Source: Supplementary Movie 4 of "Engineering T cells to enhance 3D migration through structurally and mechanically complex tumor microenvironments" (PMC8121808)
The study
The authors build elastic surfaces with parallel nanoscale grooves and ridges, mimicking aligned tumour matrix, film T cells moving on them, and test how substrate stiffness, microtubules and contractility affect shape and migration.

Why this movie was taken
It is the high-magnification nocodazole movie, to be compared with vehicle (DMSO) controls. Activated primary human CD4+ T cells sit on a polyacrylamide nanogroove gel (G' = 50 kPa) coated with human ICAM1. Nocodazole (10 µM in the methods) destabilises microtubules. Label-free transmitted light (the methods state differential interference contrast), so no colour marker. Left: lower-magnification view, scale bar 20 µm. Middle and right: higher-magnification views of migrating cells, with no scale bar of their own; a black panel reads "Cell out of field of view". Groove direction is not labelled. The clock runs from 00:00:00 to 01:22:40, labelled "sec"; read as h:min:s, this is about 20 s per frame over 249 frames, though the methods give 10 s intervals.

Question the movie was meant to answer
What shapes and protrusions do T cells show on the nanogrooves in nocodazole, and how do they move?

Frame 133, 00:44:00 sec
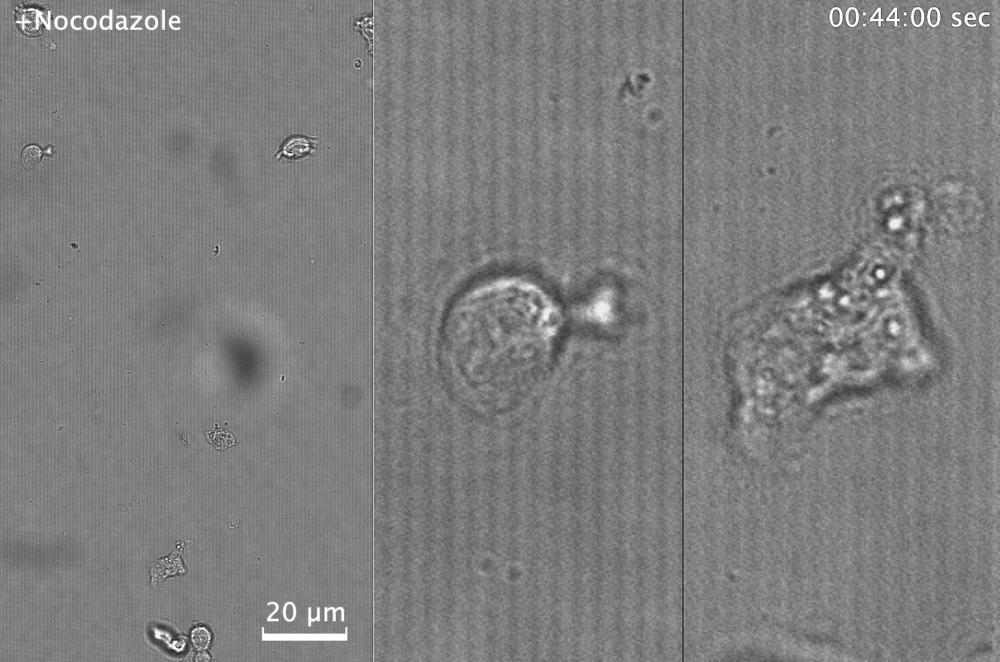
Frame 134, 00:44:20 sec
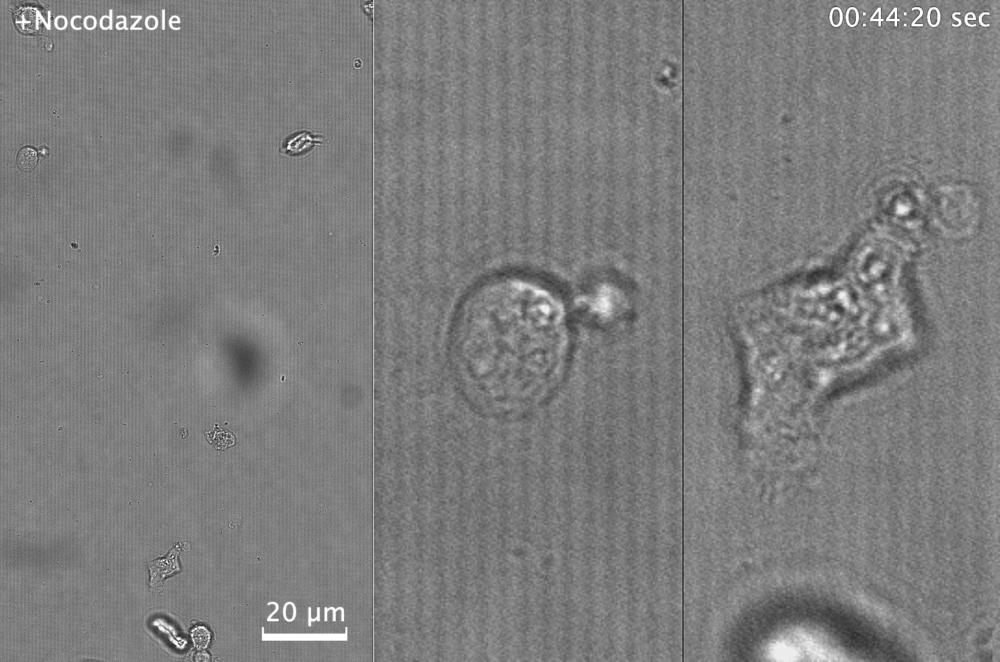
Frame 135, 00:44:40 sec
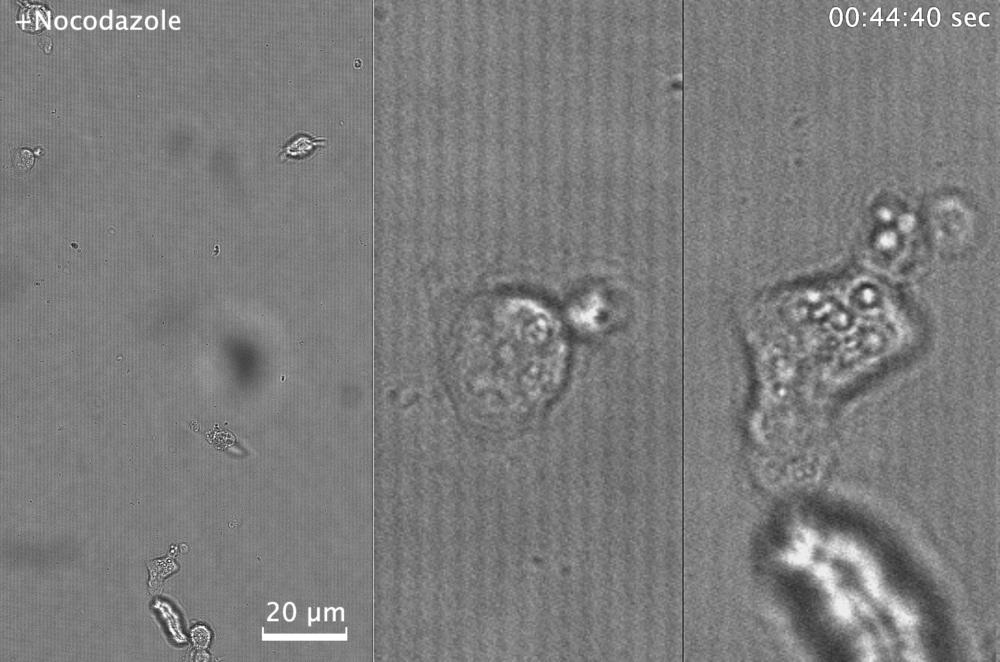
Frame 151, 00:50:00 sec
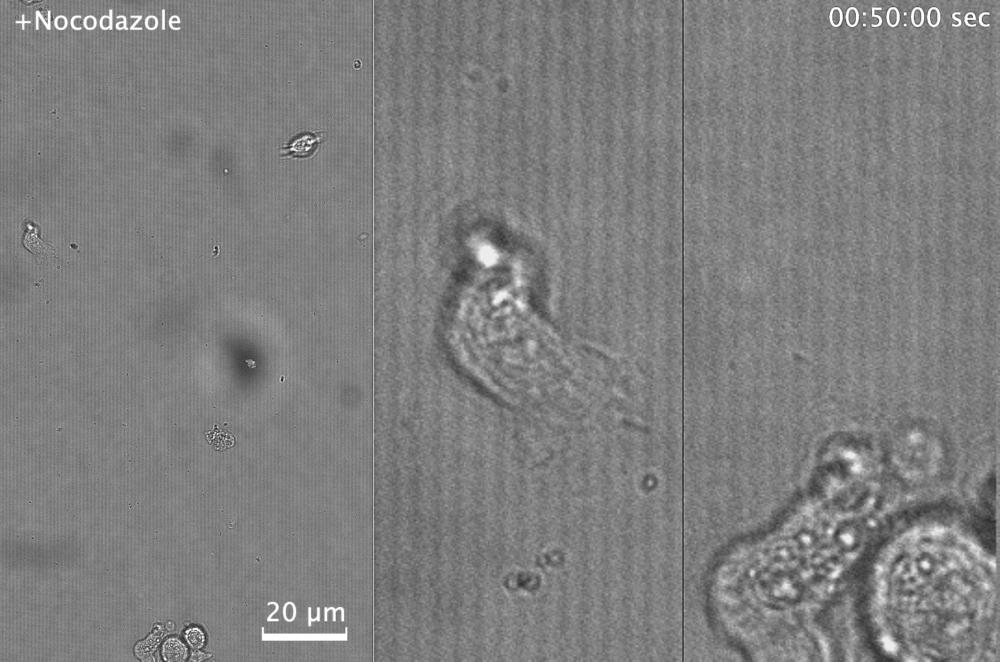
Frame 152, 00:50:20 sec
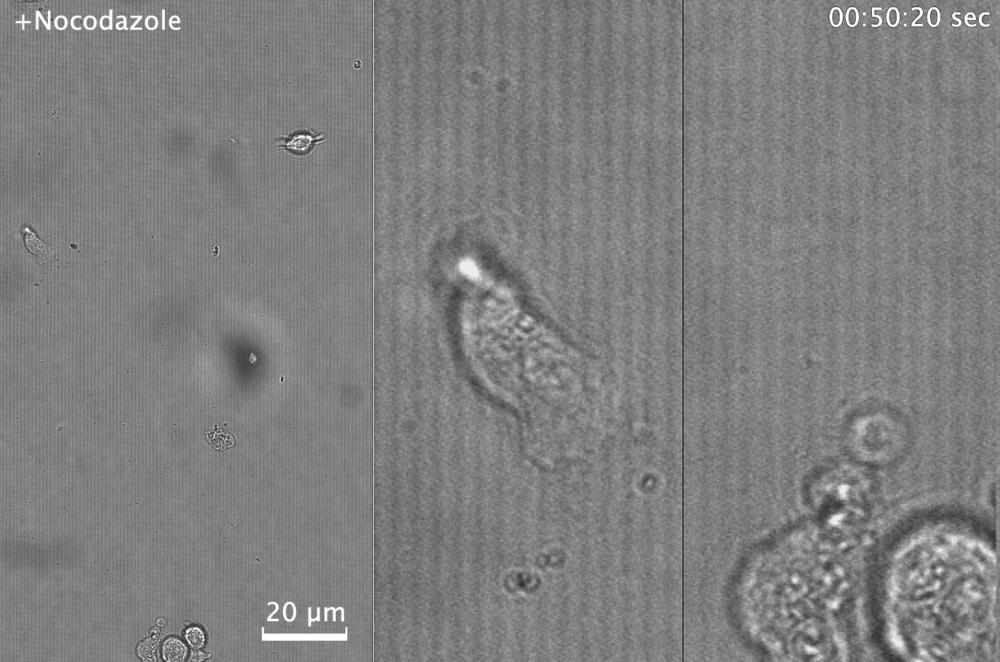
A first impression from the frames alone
Stretch and compaction recur about every 3.5-5 min, which may be a contractile oscillator. Frames and notes: this cell is compact near 37:00, 40:40, 44:00, 48:20-49:00 and 53:00, and stretched between (wedge at 42:20, long form at 47:00, longest at 51:00). Intervals are about 3.3-4.7 min. Compact forms recur later (1:01:40, 1:08:20, 1:13:00), less evenly and with split fronts between. The notes describe cycles but not their timing. Established: lymphoblasts and fibroblasts lacking microtubules can show periodic cortical contraction linked to Rho activity. Inference: nocodazole may expose such an oscillator, here converted into forward steps because the rear is stable. Few cycles in one cell could be chance, and normal T cells also crawl in cycles.

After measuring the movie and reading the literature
One drug-treated T cell crawls in regular steps
One T cell without intact microtubules stretched and compacted about five times at a nearly even pace of about four minutes as it crawled, then lost the rhythm; no second cell showed it clearly, so it looks like an ordinary crawling cycle rather than a pacemaker exposed by the drug.

What could not be tested comes first. No movie here reports RhoA or myosin or adds a contractility inhibitor, so the proposed cause, a contractile oscillator exposed by nocodazole, is untested. The DMSO comparison was run but is weak: injected rhythms of the same size were found in only 3/12 and 7/12 trials in the two DMSO cells.

The cycles themselves are real in one cell. Nearly frame by frame, it pushes a front forward, becomes long with its knob trailing, draws the rear in and becomes compact before extending again. Automatic outlines give six length peaks and five troughs between frames 107 and 169, 3.3-4.7 min apart, with a dominant period of 12-12.5 frames. After allowing for picking the best stretch of the record, length gives p=0.008; multiplied over the four magnified cells this is 0.032, and over all 13 series about 0.10. The separate low-magnification view of the same cell agrees. After frame 172 the rhythm breaks up as fronts split.

The interpretation is not supported. The other magnified nocodazole cell has no window-corrected period, although 10/12 injected bursts would have been found there. None of eight other tracks is periodic, but most had poor power. One DMSO cell shows a weak aspect-ratio rhythm of the same period, p=0.045, uncorrected, which speaks against a drug-specific clock.

Each cycle carries the cell about one body length, and speed peaks about two frames after maximum stretch (p=0.008), as extension followed by rear retraction predicts. Two measurements go against a tidy account: the coupling is not significant in the second half (p=0.31) and speed alone is not periodic (p=0.32).

Timing: Supplementary Fig. 3 shows this same cell at 2,360 and 2,820 s, agreeing with the movie's 20 s clock, so about 4 min stands. The scale bar is doubtful: groove pitch measures 0.87 um in Movie 4 but 1.79 um in Movie 1, against a 1.6 um design. Corrected speed is 7.6 um/min, still below the plotted mean of about 17; I cannot explain that.

The source paper pictures this cell only in stretched forms within the window and times no shape cycle in the passages and figures examined. The nearest paper opened, PMC2808253, reports nocodazole-driven RhoA activity and blebbing in T cells on ICAM-1 and cites older work on oscillating lymphoblasts lacking microtubules. What remains new is the timing of about five cycles in one cell, a real but probably ordinary crawling rhythm.

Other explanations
1. A contractile (RhoA-myosin) oscillator exposed by microtubule loss, about 12%. For: window-corrected p=0.003-0.035 in this cell; nocodazole raises RhoA activity in T cells (PMC2808253). Against: the other magnified nocodazole cell lacks the rhythm although 10/12 injected bursts would have been found; it does not last in this cell; a DMSO cell gives a weak rhythm of the same period. Mechanism untested.
2. Chance regularity plus choosing one cell by eye, about 15%. For: 5 cycles, one cell; length p is about 0.10 if all 13 series are counted. Against: 0.2% of AR(1) series gave six or more peaks and none with such even intervals; but AR(1) is a simple null that any crawling cycle would violate.
3. Segmentation, focus or tracking artefact, about 1%. Against: cycles are visible by eye, hold over thresholds and appear in the separate low-magnification view. Faint lamellae are missed in some frames and debris touches the front near frames 153-157.

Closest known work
- PMC2808253 (passages opened), nearest: nocodazole-treated T cells on ICAM-1 lose stable uropods and lamellipodia, bleb and raise RhoA activity; ROCK inhibition restores polarity. Same cell type, ligand and drug. Differs: no periodic whole-cell length cycle in the passages read. Left as new: timing of about five even cycles in one cell on grooves that keeps a rear knob.
- PMC7265309 (passages opened): nocodazole-treated dendritic cells in channels show directional oscillations with hypercontractility. Differs: reversals of direction, another cell type.
- Bornens 1989 and Paluch 2005, seen only as titles in PMC2808253's references, not opened: periodic cortical oscillation in lymphoblasts without microtubules; shape oscillations in cells and fragments. Same class of idea.
- PMC2864235 and PMC5980085 (abstracts only): amoeboid crawling as alternating extension and contraction; they cover the ordinary reading.

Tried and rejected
- My earlier idea that the true period is about 2 min (10 s frames) is withdrawn: Supplementary Fig. 3 times match the movie's 20 s clock.
- Circularity as readout: no peak.
- Right-panel nocodazole cell as replicate: no window-corrected period. Only frames to 103 were used because a neighbour touches it later.
- Low-magnification tracks as replicates: only the same middle cell is periodic; tracks 0-3 had poor detection power, track 8 barely moves and track 5 is probably the right-panel cell.
- DMSO middle cell as a clean control: neighbours merge in some frames and only 3/12 injected bursts were found.
- Speed-length coupling as a lasting feature: absent in frames 173-236.
- Searches did not return the classical lymphoblast oscillation paper.

